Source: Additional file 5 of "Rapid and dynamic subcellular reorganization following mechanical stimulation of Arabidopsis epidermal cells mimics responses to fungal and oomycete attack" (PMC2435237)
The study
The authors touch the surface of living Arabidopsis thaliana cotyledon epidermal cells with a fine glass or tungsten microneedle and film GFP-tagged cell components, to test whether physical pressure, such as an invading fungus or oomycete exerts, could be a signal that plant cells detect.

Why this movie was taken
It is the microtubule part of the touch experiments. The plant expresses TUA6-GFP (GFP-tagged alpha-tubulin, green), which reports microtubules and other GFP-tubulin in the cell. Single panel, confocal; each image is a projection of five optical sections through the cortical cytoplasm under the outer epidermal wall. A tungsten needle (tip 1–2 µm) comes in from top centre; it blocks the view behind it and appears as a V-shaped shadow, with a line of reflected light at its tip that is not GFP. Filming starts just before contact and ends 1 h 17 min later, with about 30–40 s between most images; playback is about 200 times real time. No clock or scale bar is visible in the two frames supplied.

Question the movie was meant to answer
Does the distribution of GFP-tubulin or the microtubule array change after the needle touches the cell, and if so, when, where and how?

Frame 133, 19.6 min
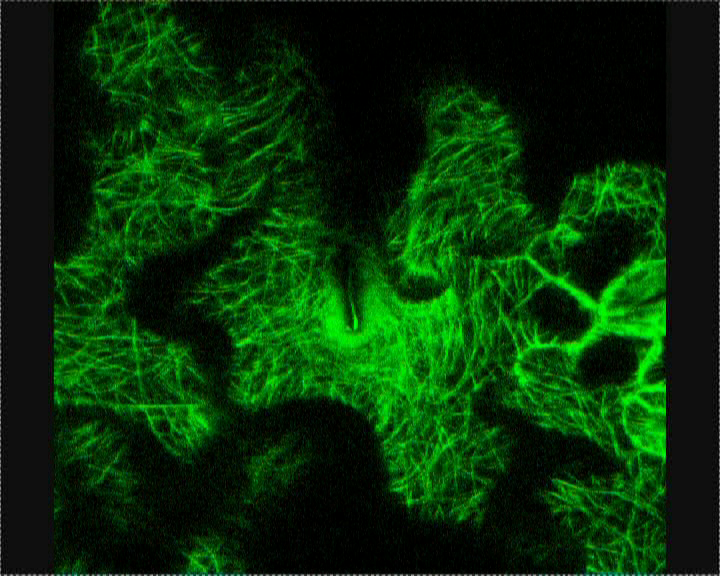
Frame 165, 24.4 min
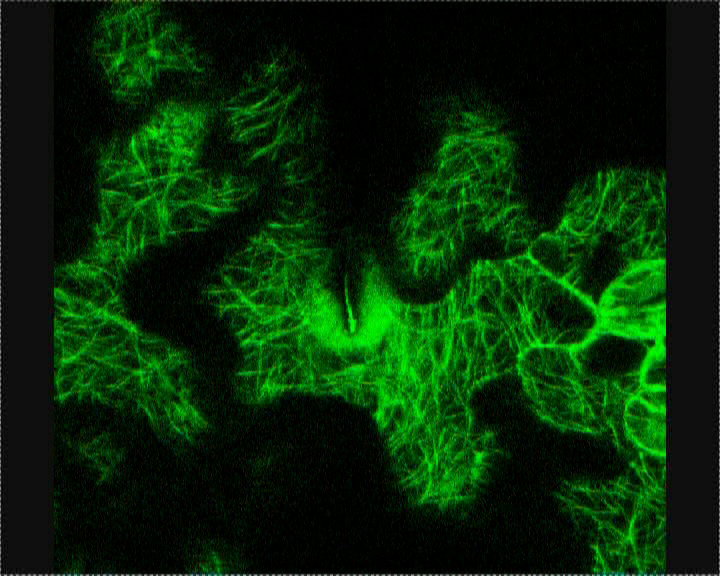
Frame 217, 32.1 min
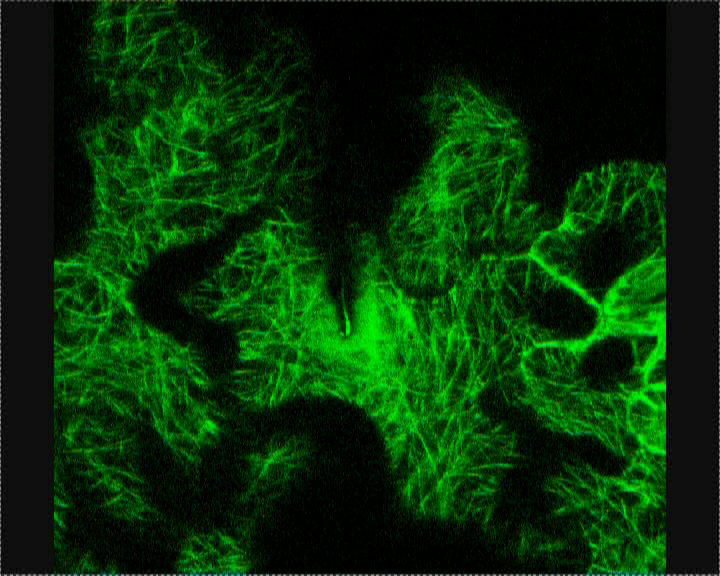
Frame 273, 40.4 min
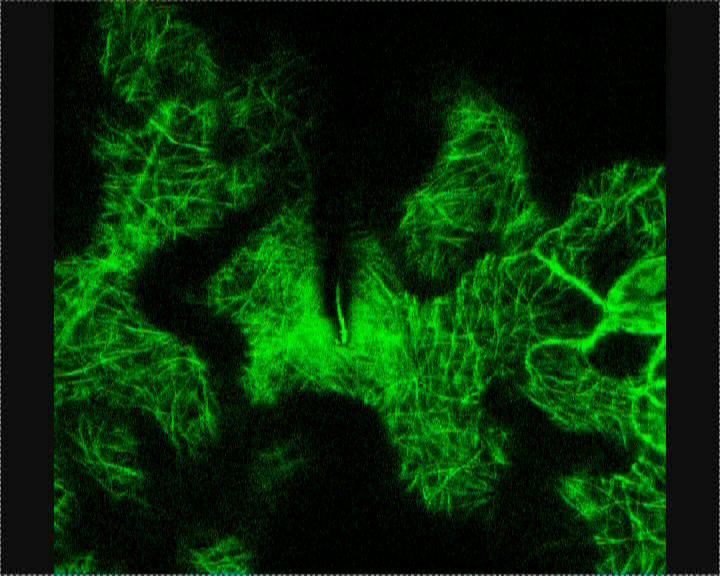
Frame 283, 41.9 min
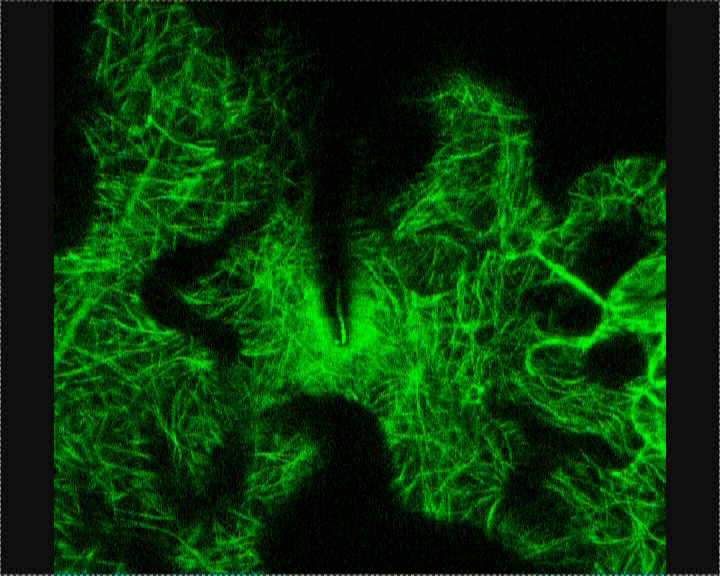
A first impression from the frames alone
The accumulation repeatedly gathers, spreads and swaps flanks under a persistent contact. Frames: the dense signal loosens at 19.6 min, forms a collar at 22-24 and a ring near 28, leans stomatal-ward at 32, becomes two-sided by 40, is compact at 52.8, spreads at 55-59, is a rounded mass at 69.3, lies on both flanks at 72.5 and is compact again at 74.8-75.8. Inference: the cell may renew delivery in bouts, with competing streams on the two flanks, instead of building one deposit. No regular period is established, and focus shifts add brightness changes.

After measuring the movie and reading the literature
Tubulin cloud under needle shifts without clear alternation
In the one touched plant cell measured, the tubulin cloud under the needle kept changing shape, as the authors already wrote, but it leaned mostly to one side and showed neither a rhythm nor a see-saw between the two sides.

Against my reading first. The decisive tests, actin inhibition, a cytosolic marker and full-depth stacks, cannot be run. One measurement window shows more side-changing than the rest, and my first explanation for the cloud's lean failed its test.

A pavement cell touched by a needle gathers a cloud of diffuse GFP-tubulin. The first reader saw it gather, spread and swap sides, and proposed bouts of delivery with competing streams. The shapes are there: collar, ring, two-sided cloud, rounded right-hand mass. The flank difference varies more than at eight placebo sites (sd 0.40 against 0.105-0.200), but as a log ratio the excess nearly vanishes (0.174 against up to 0.171).

Swapping is mostly not there. The left flank led in 1 of 85 images and the right in 49 of 85; most windows agree. In the window below the tip, however, left led in 8-9 images and the leader changed 10 times. Correlation between flanks was 0.08 (CI -0.20 to 0.26) and ran from -0.22 to 0.24 across windows and references. A strong see-saw is disfavoured; a weak one is not excluded. No period was found, while an injected 8-min wave was recovered.

Focus matters but does not explain the swings. The in-focus area falls and jumps 13 times, as if refocused. Flank steps are no larger at jumps; the centroid step is (p=0.026, one of six tests). The contact also slides left and down. The cloud lay right of the tip in 80 of 85 images, but less so when the needle moved left faster (rho=-0.44, gone after detrending), so lag is not supported and the cause of the lean stays unknown.

Three of three other touched movies show changing accumulations by eye. In the ER movie, measured roughly, the left led in 37 of 63 images, the right in 6, and flanks rose together (rho 0.32). A later contact in Additional file 6 stayed compact, so restlessness is not universal.

The paper already says that the cloud's size and shape change between consecutive z-series, that it swirls, follows the needle and thins by an hour. Figure 5C-F shows this cell and 5B a one-sided cloud elsewhere. What remains new is a mostly negative flank measurement in one cell. The best reading, about 65%, is irregular reshaping of one cytoplasm-like aggregate; its driver is inferred, not shown.

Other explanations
1) Renewed bouts with competing streams (first reader): about 8%. For: absolute swings about twice the largest placebo; 10 leader changes in the below-tip window. Against: no period, no clear anticorrelation in the tubulin or ER movie, left rarely leads. Weak competition is not excluded; latrunculin, cytosolic marker and full stacks cannot be run here.
2) Focus artefact alone: about 10%. For: in-focus area falls and jumps 13 times, as if refocused; centroid x-step is larger at the 10 tested jumps (9.0 v 5.6 px, p=0.026, one of six tests). Against: no larger step in ln(L/R) (p=0.36), left (0.62), right (0.14), sum (0.66) or footprint (0.10); detrended correlations with area -0.01 to -0.17.
3) Needle motion and cell geometry alone: about 10%. For: the tip moves about 38 px left and 34 px down in the frame while the cell drifts right. Against: the lag test above; it does not explain image-to-image changes.
4) Rounded mass near 69 min is a nucleus or other large body: that episode only; no nuclear marker, cannot tell.

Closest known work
PMC2435237 (opened; the only paper opened): same movie, same changing, swirling, needle-following cloud. What it lacks: flank measurement. What that adds is mainly a negative result in one cell. Its Discussion cites refs 36-38 for nuclear and cytoplasmic migration towards a needle; not read. Seven searches returned no other needle study with tubulin flank dynamics; PMC9187236 (abstract opening only) is about Phytophthora hyphae, not the plant cell.

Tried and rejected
Clear antiphase and period. Focus resets as sole cause. Centroid lag behind needle motion as cause of the right lean: tested, came out against. Repeated frames: each image is held for several frames, so unique images were used. Saturation: at most about 0.0002 of pixels in sampled frames. Limits: tip seeded by eye; first placebo run crashed and was redone; some placebos lie in the touched or neighbouring cells; about 20 window variants are not independent tests.

